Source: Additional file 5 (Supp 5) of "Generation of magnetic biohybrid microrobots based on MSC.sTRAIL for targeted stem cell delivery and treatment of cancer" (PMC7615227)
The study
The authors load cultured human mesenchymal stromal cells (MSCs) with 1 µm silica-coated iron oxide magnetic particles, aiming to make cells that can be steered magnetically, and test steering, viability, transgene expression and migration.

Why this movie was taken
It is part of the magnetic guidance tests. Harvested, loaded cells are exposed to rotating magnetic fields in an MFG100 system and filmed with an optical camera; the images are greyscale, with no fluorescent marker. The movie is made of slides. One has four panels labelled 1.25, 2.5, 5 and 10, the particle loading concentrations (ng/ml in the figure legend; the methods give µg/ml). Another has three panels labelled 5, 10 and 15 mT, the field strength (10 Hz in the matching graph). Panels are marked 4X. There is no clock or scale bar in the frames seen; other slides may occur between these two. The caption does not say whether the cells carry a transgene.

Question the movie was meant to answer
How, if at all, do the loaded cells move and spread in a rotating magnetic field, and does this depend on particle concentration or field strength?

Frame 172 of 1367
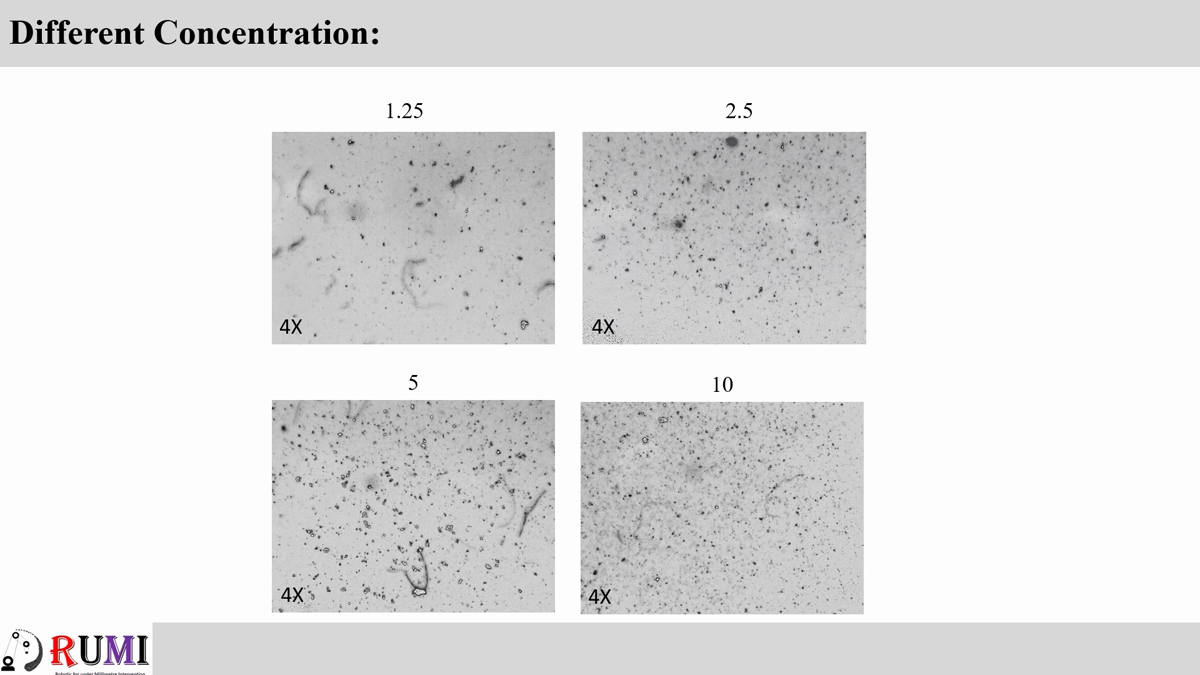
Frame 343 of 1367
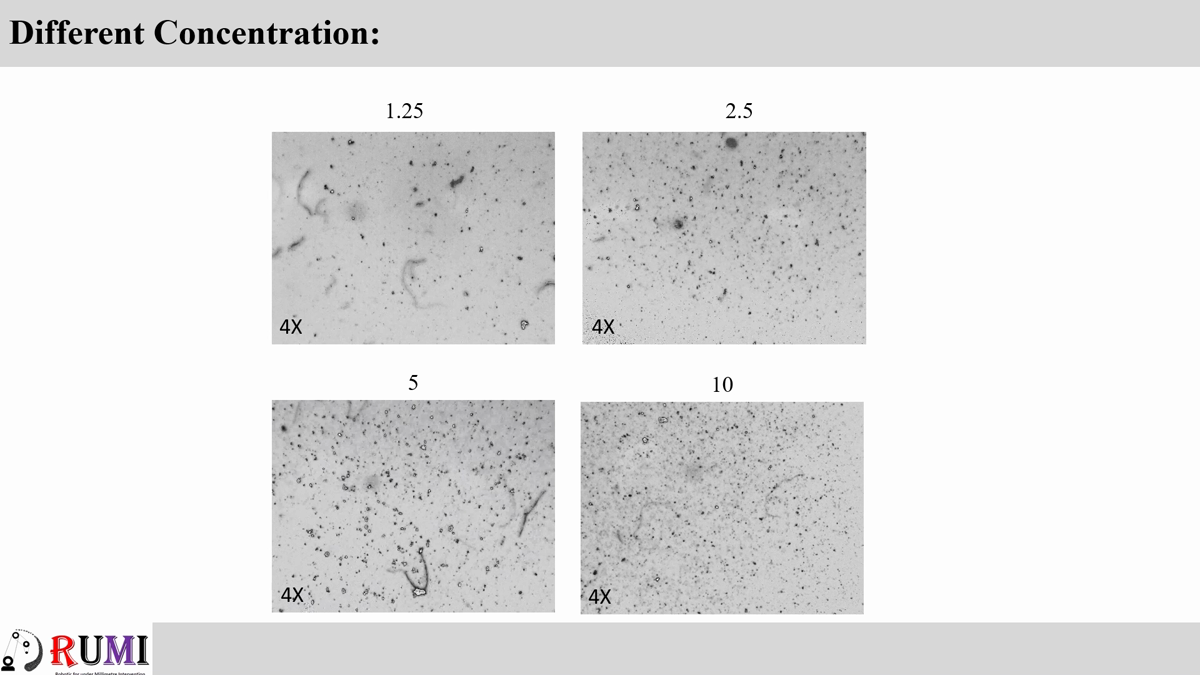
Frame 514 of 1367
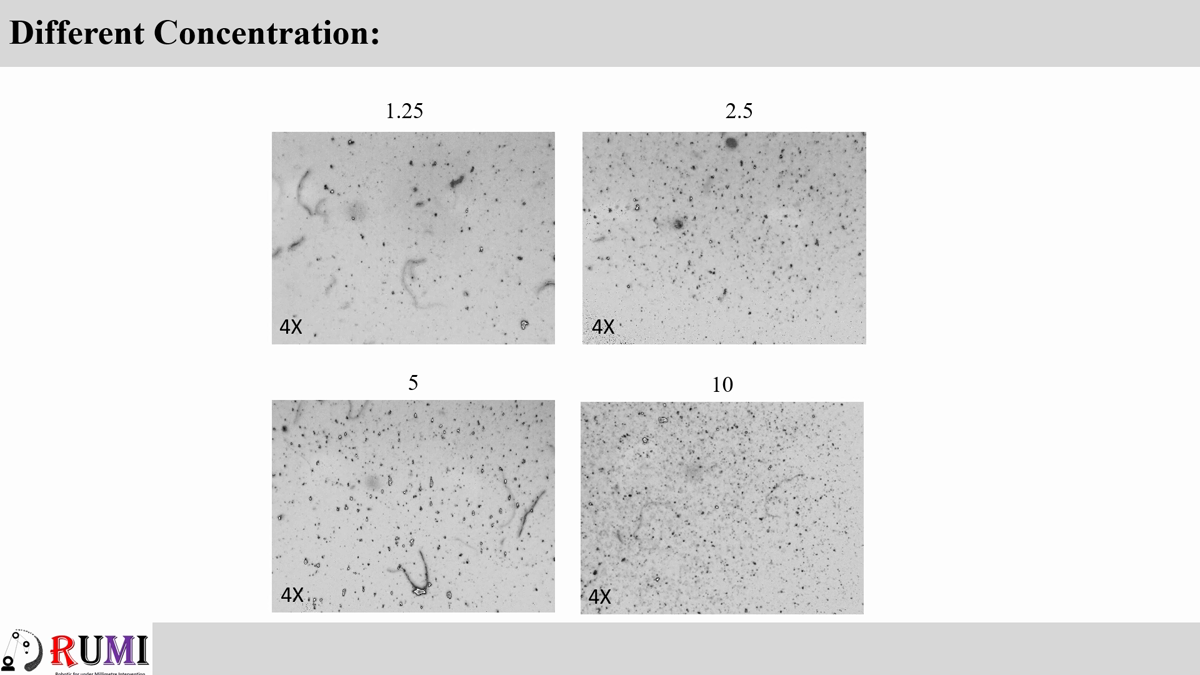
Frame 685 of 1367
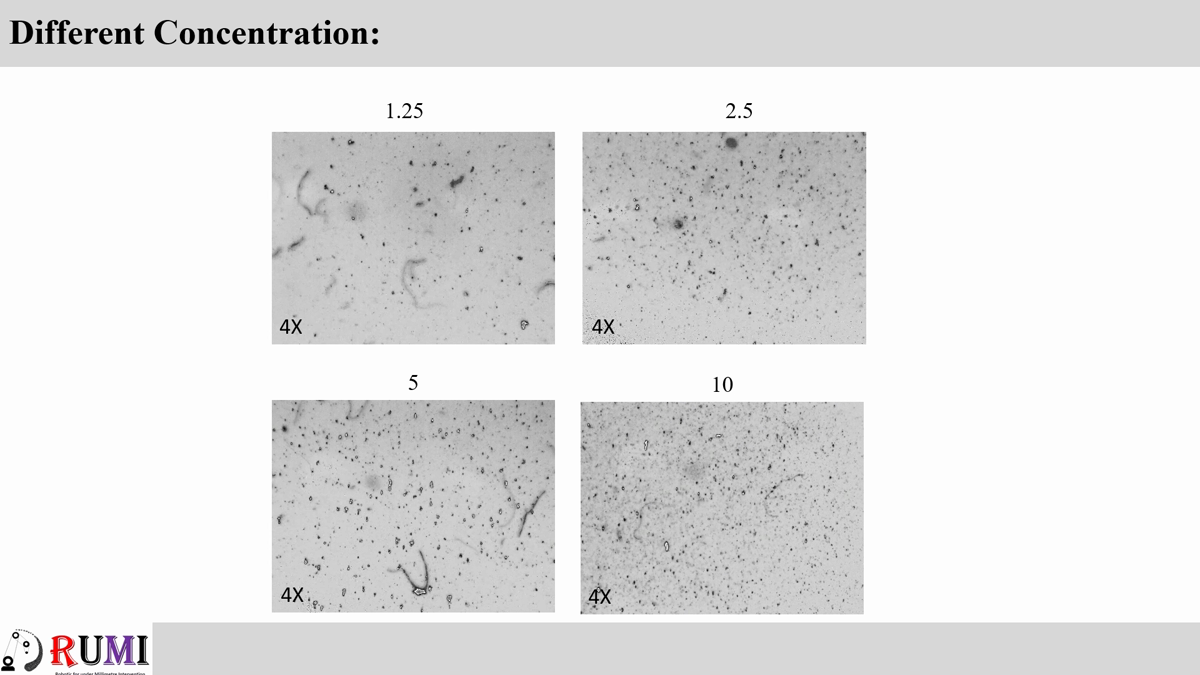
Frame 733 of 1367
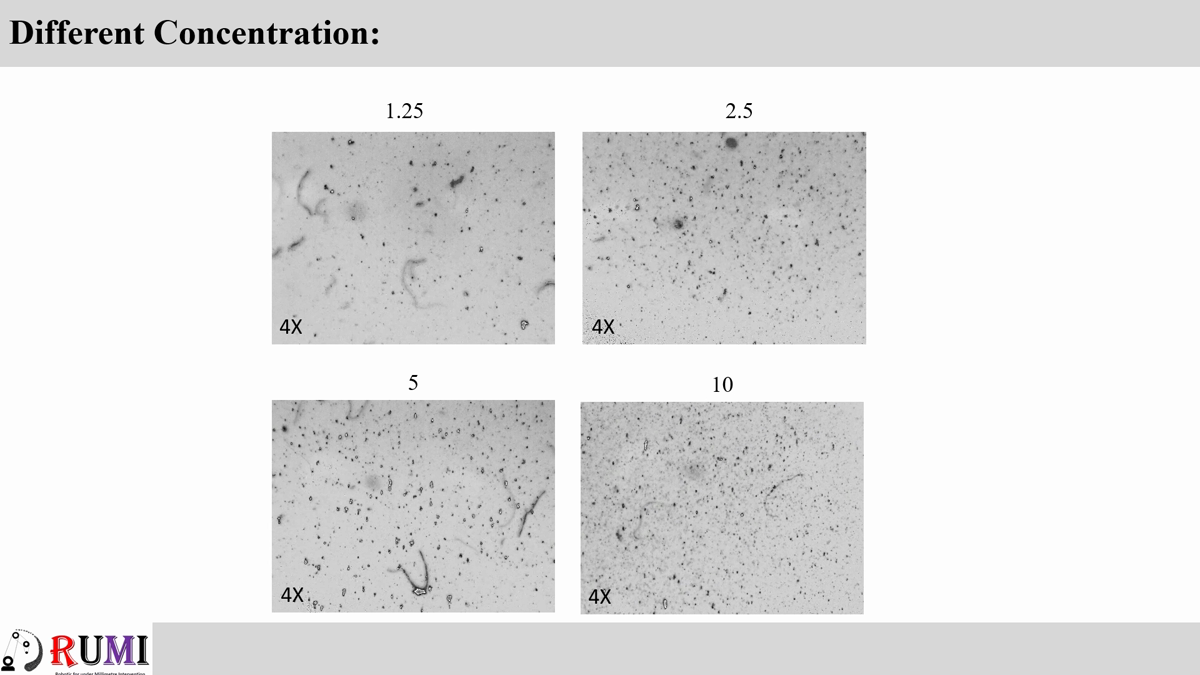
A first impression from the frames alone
Loose groups break up while the survivors become elongated and point along the travel direction. Before this clip plays, the cells at 5 lie in irregular loose groups. By about frame 508 they are more separated, and many are short units sharing one long-axis direction, the direction of travel. Slow bodies align too, so motion blur is unlikely. Established physics: in a field rotating in a plane, magnetised neighbours attract on average within that plane and repel along its axis. If the plane contains the travel direction, one interaction could both join cells end to end and push side-by-side cells apart. That would make dispersal and short-chain formation the same process. Shear alignment or unequal speeds are rival explanations.

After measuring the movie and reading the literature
Iron-loaded cell clumps line up as they travel
When iron-loaded stem cells start to move in the clip at loading 5, about two thirds of the followed bodies (65 of 96) come to lie more along the direction of travel and close neighbours separate mainly along that direction, but the cause, probably rolling in the rotating field, was not tested.

What cannot be tested comes first. There are no unloaded cells, no marked field-off control and no clip with the field axis turned, and the passages I read do not state the field plane. The cause of what follows is inferred.

At loading 5 the clip runs from about frame 313 to 526. Cells lie nearly still for some 20 frames, then travel down the image. Before motion, long axes point all ways: the per-track alignment score is 0.03 (interval -0.08 to 0.13). Late in the clip it is 0.29 (0.22 to 0.37). The change starts around 340-346 and is largely complete by 358. Followed one by one, 65 of 96 bodies shift toward the path, against 83 of 149 in the still opening. In the clip at 10 it is 50 of 75; at 2.5 it is 46 of 80, which chance could give.

The evidence is not uniform. The slowest bodies in panel 5 are aligned as a group, against motion blur, but in the 1.25 clip they are not, and bodies that moved under 3 pixels do not shift significantly in any clip (21 of 34, 25 of 46, 24 of 42). Aspect ratio rose in only 49 of 96, so 'become elongated' does not hold generally. Bodies mainly become narrower across the path, and large ones lose area, so some have split. Narrowing fits lumps that stand up and roll, seen edge-on, but is not specific to it.

Groups loosen, partly because density falls: 175 to 133 bodies, with spacing relative to a matched random pattern nearly unchanged, 1.10 to 1.07. Close pairs along the path separate by 1.14 pixels in twelve frames (138 pairs), side-by-side pairs by 0.26 (165 pairs), barely above zero. Side-by-side neighbours are not depleted in any of the three clips. This speaks against sideways repulsion as the main cause. Unequal speeds suffice, though size hardly predicts speed (correlations 0.01 to 0.12).

Cells do join end to end: one case is clear, frames 376 to 439. Splits are about as common as merges late on, so net chain growth is not shown. Pair statistics omit fused pairs and cannot exclude attraction.

The paper plots distance-based dispersion, not orientation. Beads that stand up in the field plane and roll are known, as is spreading by unequal speeds, direction-dependent attraction between bead chains and rolling red cells. What remains is a count in another loaded cell. Filming unloaded cells and turning the field axis would decide.

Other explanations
1. First reader's single interaction (attraction along the path plus repulsion across). For: one clear end-to-end joining; side pairs at 4-8 px drift apart 0.26 px (CI 0.01-0.51). Against: a quarter of the end-on separation, gone by 12 px; side neighbours not depleted: at 4-8 px observed/null is 0.84 to 0.86 in 5, and rises in 2.5 (0.45 to 0.78) and 10 (0.58 to 1.12), opposite to the prediction; end-on close neighbours fall in 5 (0.92 to 0.40), partly because joined cells count as one. Joining by attraction about 0.35; repulsion as main cause of dispersal about 0.06.
2. Shear or bulk flow. For: common direction, no unloaded control, individually stationary bodies not shown to turn. Against: about half the bodies hardly move beside moving ones; slowest bodies in panel 5 have C2 0.46. About 0.2.
3. Motion blur or codec smear. Against: slowest in panel 5 align; width shrinks. For: in 1.25 only faster bodies align. About 0.05.
4. Selective loss of differently oriented clumps, or splitting that leaves narrow remnants. For: large bodies 20.4 to 7.1 per frame; tracked large bodies lose area (41 to 27). Against: 34 of 50 area-stable bodies shift. About 0.1 as main cause.
5. Alignment to a field component or gradient along the path without rolling. Not excluded; about 0.1.
Rivals overlap; these need not add to one.

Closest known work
Nearest: PMC4725760 (opened, passages): superparamagnetic beads form wheels in a rotating field, stand up and roll when the field axis is tilted to the surface plane. Same: upright bodies in the rotation plane. Differs: bare beads, upright posture known rather than inferred.
PMC8948265 (opened, passages): wheels spread through unequal speeds; flipping breaks large wheels. Differs: beads, and there size explains speed, here it hardly does.
PMC6425453 (opened, passages): bead chains in a precessing field with attraction or repulsion set by direction. Differs: designed repulsion.
PMC10955931 (opened, passages): simulated rotating dipoles form disks that repel along the axis; hydrogel bodies roll out of plane.
PMC9321327 (opened, passages): two-sphere bodies roll faster than single spheres.
PMC10591291 (opened, passages): bead-carrying red cells roll in a uniform rotating field.
Left as new: a count of path-aligned bodies among loaded stromal cells (65 of 96), nothing about mechanism.

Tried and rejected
A check gave no output; redone as a check. Pair correlation did not show gain along and loss across travel. Single-clip pair drift too noisy; pooled version omits fused pairs and pairs are not independent. Merge/split counts include flicker. My earlier claims that larger bodies are faster, that slow bodies align equally at all speeds, and that length grows were tested or rechecked: speed-size rho is 0.01-0.12, barely moving bodies are individually not significant, and tracked length falls overall. Field-strength clips are too sparse to rank. No dose claim: cell number differs between loadings and field is not stated on the slide.

